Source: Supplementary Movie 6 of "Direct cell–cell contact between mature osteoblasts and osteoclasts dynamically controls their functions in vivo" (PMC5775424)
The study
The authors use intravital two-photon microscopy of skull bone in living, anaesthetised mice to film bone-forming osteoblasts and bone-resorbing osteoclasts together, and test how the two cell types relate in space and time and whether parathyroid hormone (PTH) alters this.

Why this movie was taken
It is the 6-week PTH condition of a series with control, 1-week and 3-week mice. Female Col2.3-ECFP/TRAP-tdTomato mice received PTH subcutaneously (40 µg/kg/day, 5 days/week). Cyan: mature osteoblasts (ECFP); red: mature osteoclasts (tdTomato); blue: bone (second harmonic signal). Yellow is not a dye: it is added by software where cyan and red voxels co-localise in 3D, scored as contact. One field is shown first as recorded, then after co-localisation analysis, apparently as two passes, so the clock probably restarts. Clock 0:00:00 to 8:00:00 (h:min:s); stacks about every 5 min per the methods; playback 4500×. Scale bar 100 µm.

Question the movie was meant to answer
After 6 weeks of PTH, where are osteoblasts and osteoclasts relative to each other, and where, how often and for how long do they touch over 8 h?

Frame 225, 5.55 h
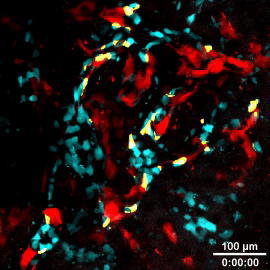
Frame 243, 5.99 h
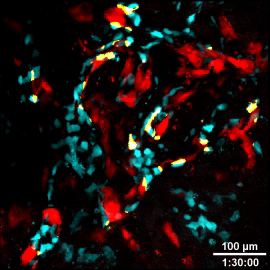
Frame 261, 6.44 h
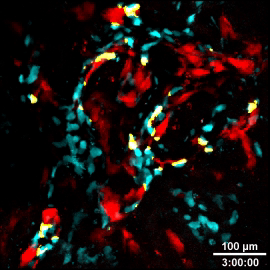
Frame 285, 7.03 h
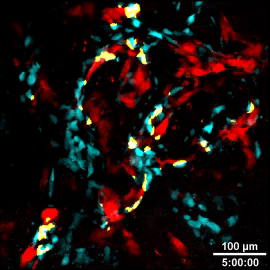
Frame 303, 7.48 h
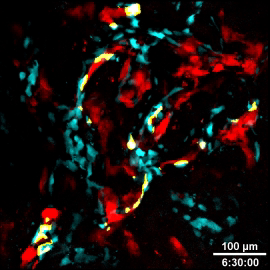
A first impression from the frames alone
One osteoblast gains osteoclast reporter over most of its body, then loses it within hours. Seen: this osteoblast has a marked edge at 0:00 and only a pale lower tip around 1:00-1:30. Most of its lower body is co-localised by 3:30-4:00, the marks spread to its neighbour by 5:00, and neither is marked at 6:30, though both osteoblasts remain. The raw pass also shows it paling and then recovering. No bulky osteoclast body is seen arriving over it. Inference: a thin osteoclast sheet may slide over or wrap the cell and withdraw, which would be a larger interface than edge contact. Osteoclast-derived material taken up and cleared, or a thin cell passing at another depth, are alternatives. The notes describe this only as contact at the top of the arc, not as reversible whole-cell double signal.

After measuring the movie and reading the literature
Bone-eating cell's arms may briefly cover a bone-builder
In a living mouse skull, one bone-forming cell shows the red label of neighbouring bone-resorbing cells over most of its outline for about two to three hours and then loses it, most likely because thin arms of those neighbours reach over or under it from two sides and then withdraw.

What could not be tested comes first: the public movies are projections, so no slice shows whether the red lies on, under or inside this osteoblast. One timing measurement also goes against the simplest story.

The observation itself holds for this one cell. Touched at its edge at the start, it is almost unmarked at 1.5 h, about 70% yellow at 4 h and unmarked from 6.5 h. The untouched recording agrees: mean red falls to 25, climbs to 77 and drops to 15, without saturation and with nearly constant field-wide red. Among 26 bright cyan objects it is the reddest, so cyan bleed-through is not the cause. The cell survives.

The claim that nothing is seen arriving is not right. The right arm of the lobed osteoclast lies on the cell and leaves. Red then builds below the cell and later empties, in step with a spot in its lower end (r=0.92). From about 3.5 h a bridge from a red node at the upper left appears, and the brightest red in the cell moves to that side. I infer that osteoclast processes lie over or under the cell in turn, at about 65%.

Against this, the inner spot leads the red below by about 15 minutes, on the way up and down, and is present when the gap is still dark; the cell's top also fades before the upper bridge does. This is compatible with a thin process at another depth, but leaves some room for uptake (about 10%). Passing at another depth without contact is about 20%.

The yellow also exaggerates. From 3.5 to 4.5 h the marked share doubles, 0.37 to 0.80, at flat mean red. The software enhances edges and builds surfaces before scoring overlap.

Similar rise-and-fall cells: 3 of 64 tracks here, 2 of 84 in the 3-week field, 0 of 55 in control and 0 of 66 at 1 week. A red arm is visible in 3 of these 5 cells and not resolved in two. With one field each, no PTH effect is claimed.

The paper already reports moving projections, contact loss and durations up to 8 h and greater deformation of osteoclasts in contact. It does not, in what I read, measure how much of an osteoblast is covered. A later paper from the same laboratory studies contact duration. This is a new example of known contact dynamics; whether a broad sheet-like interface exists needs the original slices.

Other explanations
1. A process at another depth without true contact, merged by axial blur, edge enhancement and segmentation: about 20%. For: marked share doubles at flat red. Against: 1-µm z-steps and a 3D rule. It cannot be separated from contact here; the refutation test proposed by the first reader is unrun.
2. Osteoclast material taken up and cleared: about 10%. For: an inner red spot exists before the bridge below is obvious and leads it by about 15 min. Against: level and changes follow the outside red, red shifts towards the new bridge, and it is gone within about 2 h. Rat work argues against osteoblasts taking up osteoclast TRAP, but did not test reporter transfer.
3. Full wrap or engulfment: about 3%. Most of the outline is marked, but red is lopsided and the osteoblast persists.
4. Osteoblast expressing the TRAP reporter: about 1%; a stable cytosolic protein is not expected to vanish in about 2 h (established knowledge).
5. Bleed-through, bleaching, drift: about 1%.

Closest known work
Nearest: PMC5775424 (source, opened): same mice, moving osteoclast projections, reversible contacts. Left as new: only that the mark can cover most of one osteoblast's outline and clear, with input from two sides.
PMC8035405 (passages opened): same laboratory and reporters; SLPI supports PTH-induced contact; co-culture contacts generally under 1 h, longer with Slpi; coverage not described in the passages read.
PMC7181839 (passages opened): zebrafish osteoclasts protrude and take up osteoblast vesicles; the opposite transfer.
PMC4148331 (passages opened): TRAP in rat osteoblasts attributed to their own synthesis; fixed tissue.
PMC7604953 (passages opened): review restating the contact result.
PMC7938889 (not opened, abstract only): osteoclast fission and recycling in vivo.

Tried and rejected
Bleaching, gain, saturation and bleed-through: rejected; my first statement that bright cyan cells stay low in red was too broad, since 10 of 26 are above about 30. One whole-cell event: rejected, the red comes in phases. Yellow area as interface area: rejected. Strand growing into the cell as the first step: not supported, the inner spot leads by about 15 min. A PTH-specific event: not shown (5 events, one field per condition). In my first draft I credited the 3-week example to the wrong picture: the clear one is (225,109); a check shows a dense cluster where no arm is resolved. Searches for osteoclasts engulfing osteoblasts, or osteoclast-to-osteoblast transfer in vivo, gave no direct match.

